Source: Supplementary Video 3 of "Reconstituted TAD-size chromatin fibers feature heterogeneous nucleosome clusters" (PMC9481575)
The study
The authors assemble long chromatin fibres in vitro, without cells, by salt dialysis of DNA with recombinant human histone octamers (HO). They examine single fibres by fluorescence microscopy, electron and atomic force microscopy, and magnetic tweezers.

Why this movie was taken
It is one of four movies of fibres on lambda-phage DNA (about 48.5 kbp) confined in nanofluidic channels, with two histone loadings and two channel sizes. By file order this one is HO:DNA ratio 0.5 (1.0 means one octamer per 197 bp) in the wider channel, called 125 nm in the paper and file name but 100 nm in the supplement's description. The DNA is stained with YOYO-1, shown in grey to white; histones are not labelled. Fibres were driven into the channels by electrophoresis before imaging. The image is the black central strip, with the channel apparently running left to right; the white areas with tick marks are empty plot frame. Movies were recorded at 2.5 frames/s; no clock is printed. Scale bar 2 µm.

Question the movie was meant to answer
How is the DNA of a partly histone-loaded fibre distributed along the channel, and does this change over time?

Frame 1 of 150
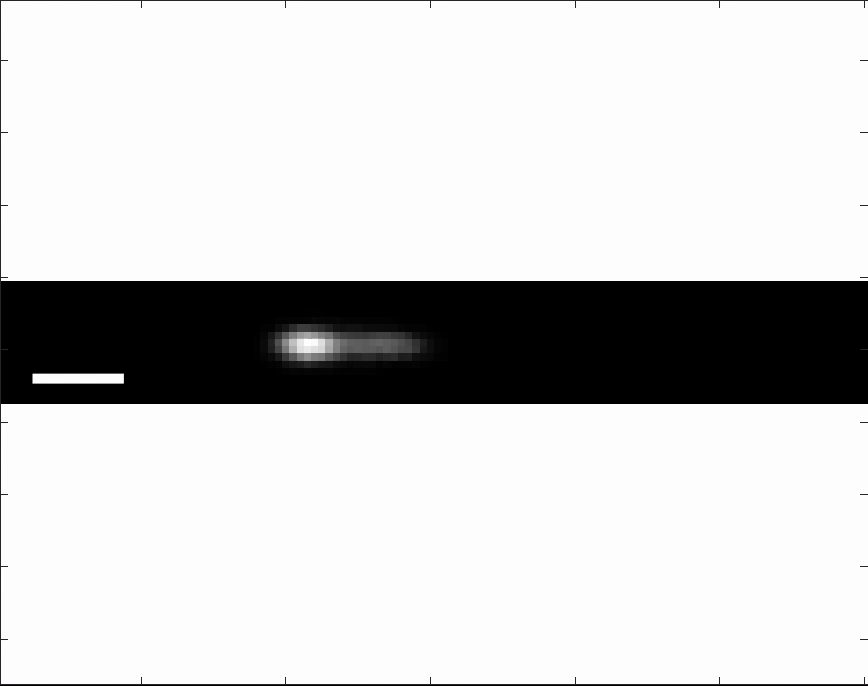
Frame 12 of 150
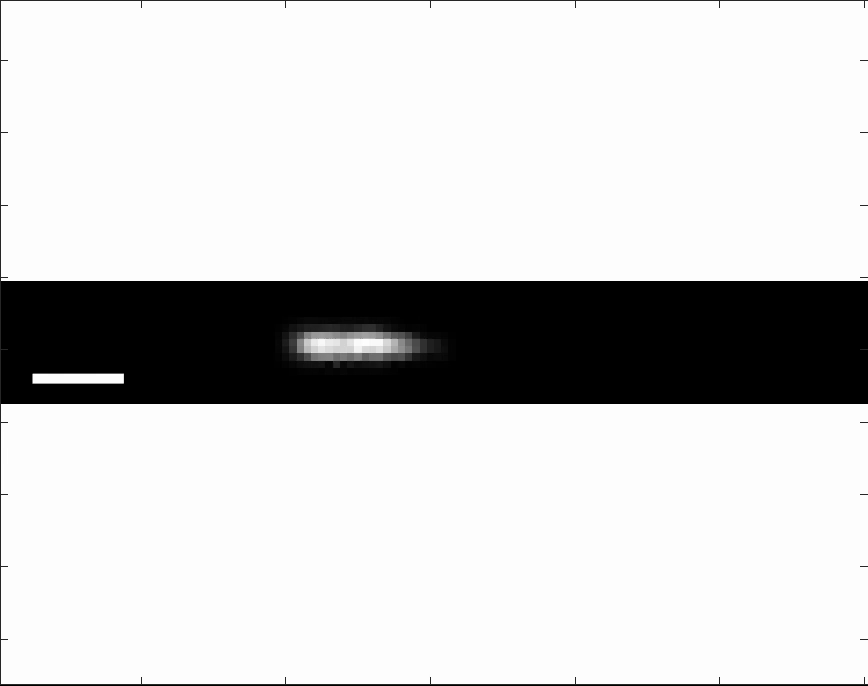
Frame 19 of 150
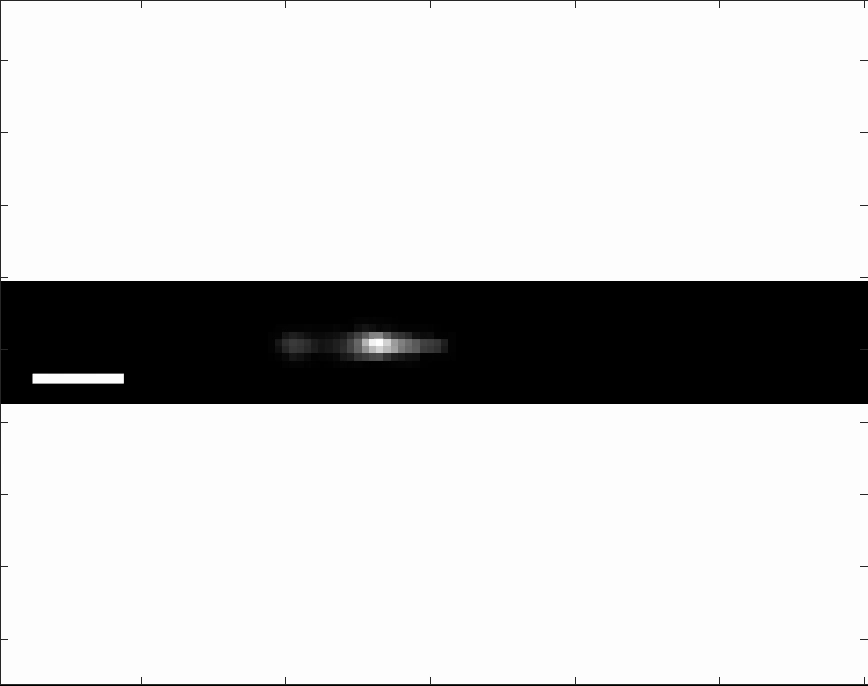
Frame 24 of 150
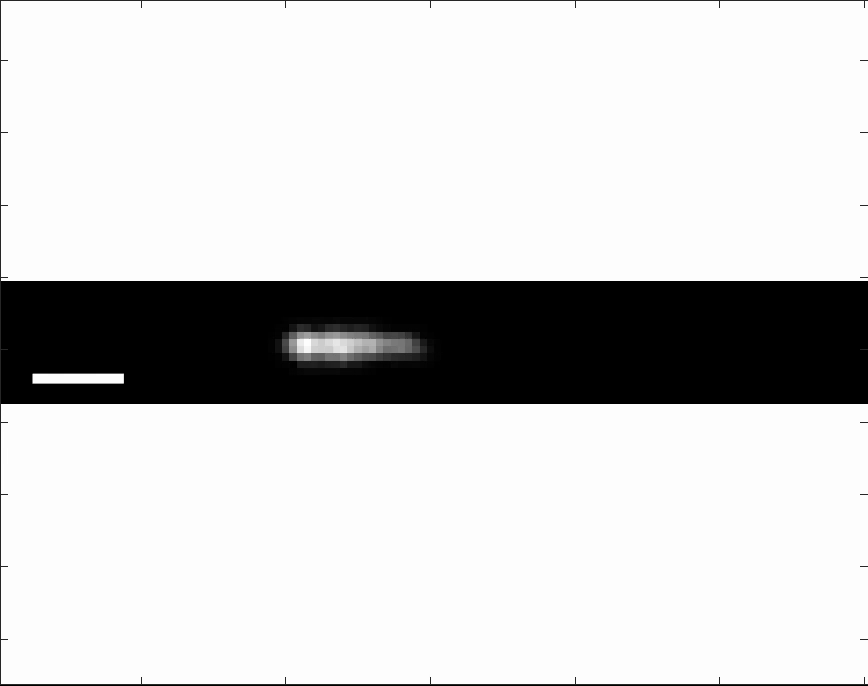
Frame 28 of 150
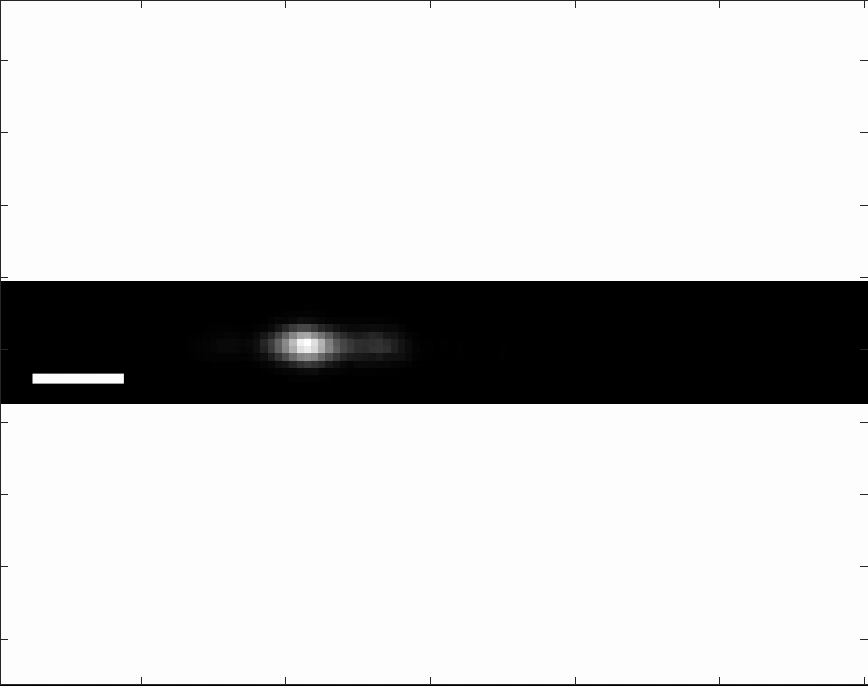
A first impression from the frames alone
One fibre edge stays nearly fixed while the other ranges over micrometres. Seen in frames: in most frames from 1 to 129 the visible edge away from the patches lies within a band of roughly 0.6 µm (for example frames 4, 8, 31, 34, 44, 83, 110, 118, 123, 129). The patch-side limit moves by about 4 µm. The edge is often abrupt, even in evenly packed frames such as 8 and 31. A free fibre should fluctuate at both ends. Inference: this end may be pinned, meet a constriction, or sit at an edge of the channel's favourable region, so that much of the apparent collapse is slack moving toward or away from an anchor. Exceptions (frames 88, 89, 91, 103, and the later passage beyond this place from about frame 131 described in the summary) mean any anchor would be leaky or release.

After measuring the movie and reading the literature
Steady right edge, partly made by image contrast
As shown, the right edge of one DNA-histone fibre in a narrow channel moves less than its left edge, but most of that difference fades when frames are put on a comparable contrast; bright spots do keep returning to the same places, for a reason that is untested.

The movie shows one lambda-DNA fibre, partly loaded with histones, along a narrow channel. The first reader saw its right edge stay put while the left ranged over micrometres. The test this needs, tracking raw data at fixed scaling, cannot be run: the background is cut to zero and every frame is stretched to full brightness.

As displayed, the claim holds for the main bright body. Over frames 1-129 the right edge has an SD of 0.30 µm and the left 0.88 µm, with the left more variable in 10 of 10 time blocks. Counting detached patches the variance ratio is 3.0 instead of 8.8, and signal lies beyond 10 µm in 20 of 129 frames.

It does not hold well once display is considered. When every frame is clipped until the fibre has the same visible height, the main-body ratio falls to 3.1 or 1.3, depending on the height chosen; about 2 remains for the outer edges. In frames 1-18 both edges are equally still as displayed, and clipping those frames hard makes the right edge the variable one. Both edges follow visible height. The brightest column, which scaling cannot move, is bounded on both sides, 6.6 to 9.1 µm. The edge is not sharper than the left one. The best reading is therefore that uneven DNA density and a high black level make most of the one-sidedness. This is inferred; the hidden signal cannot be recovered.

Something else may remain. The right edge is back at 9.67 µm after the body's excursion past frame 131, which is one event. Bright spots recur at fixed positions more than a block-shift null allows in 4 of 4 movies. Leaky holding places in the channel would explain both, but so might a fibre that simply does not drift, or a fixed camera pattern. A permanently tethered end does not fit, because the body passes the position. The one-sided edge itself appears in 0 of 3 other movies: Video 1 is steady on both sides and Videos 2 and 4 are not steady on the right.

The source describes blobs that join and separate, and reports no significant sticking; Fig. 1D shows only stills. The nearest opened study is bare DNA pushed against a built barrier. What is left as possibly new is the recurrence of spot positions in these four movies, with its cause untested.

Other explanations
1) Leaky holding places fixed in the channel (wall adhesion or local width change), about 30% as main cause of the steady edge. FOR: spots recur at fixed positions in 4 of 4 movies against a null that shifts 10- or 20-frame blocks by up to 0.64 µm; edge back at 9.67 µm after the excursion; peaks on both sides of about 9.6 µm in frames 134-136 and a 9.61 µm peak in frame 135. AGAINST: a separate peak near the edge in only 24 of 89 eligible frames and at scattered places (8.98-10.1 µm); body edge retreats to 8.09-9.03 in frames 89-91 and 8.73-9.03 in 102-105; recurrence would also follow if a fibre simply did not drift, or from a fixed camera pattern; neither tested. Pinning and geometry cannot be separated. 2) Chance in one fibre with uneven clutches, about 10%: one molecule, 51 s. AGAINST block test p = 0.0023, but that test used displayed data. 3) Permanently tethered end, about 3%: AGAINST signal beyond the edge in 20 of 129 frames and passage of the body after frame 131. 4) Fixed crop or mask, about 2%: AGAINST signal crosses the position. Residual flow or field was not testable.

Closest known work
PMC5904144 (opened, passages), nearest: bare DNA pushed by flow against a built slit barrier has an edge at the barrier and a free opposite edge; here the DNA carries histones, no barrier was built, and the one-sidedness is largely contrast-dependent. PMC9481575 (source, opened): same movie, blob fluctuations and no significant sticking; does not report fixed positions. PMC6030079 (opened, passages): DNA with enzymes in 100 nm channels; BSA added to prevent wall sticking; no steady chromatin edge. PMC3057976 and PMC12455114 (opened by keyword, no match). PMC5634460 and PMC6432381 seen only in search results. The source's reference 27 (T4 chromatin, same kind of channel) was not found by search and remains unread. Left as possibly new: recurring spot positions in these four movies, cause unknown.

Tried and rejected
My first draft used the upper bound of the brightest column as scaling-free support for one-sidedness; withdrawn, because that column is bounded on both sides (6.58-9.14 µm). Saturating MSD as proof of an anchor: withdrawn, the left edge and the centre of mass (about 0.7 µm²) also plateau. Fixed mask: rejected, signal crosses the position. Fixed spot at the edge as proof of a pin: 24 of 89 frames, variable position. Per-station SDs of 0.13-0.21 µm in hand-chosen windows replaced by the block-shift test. Checks mis-set the strip or frame range for profiles; tracking was redone in a check. Not testable here: end labels, raw intensity, channel image, driving the fibre along the channel.

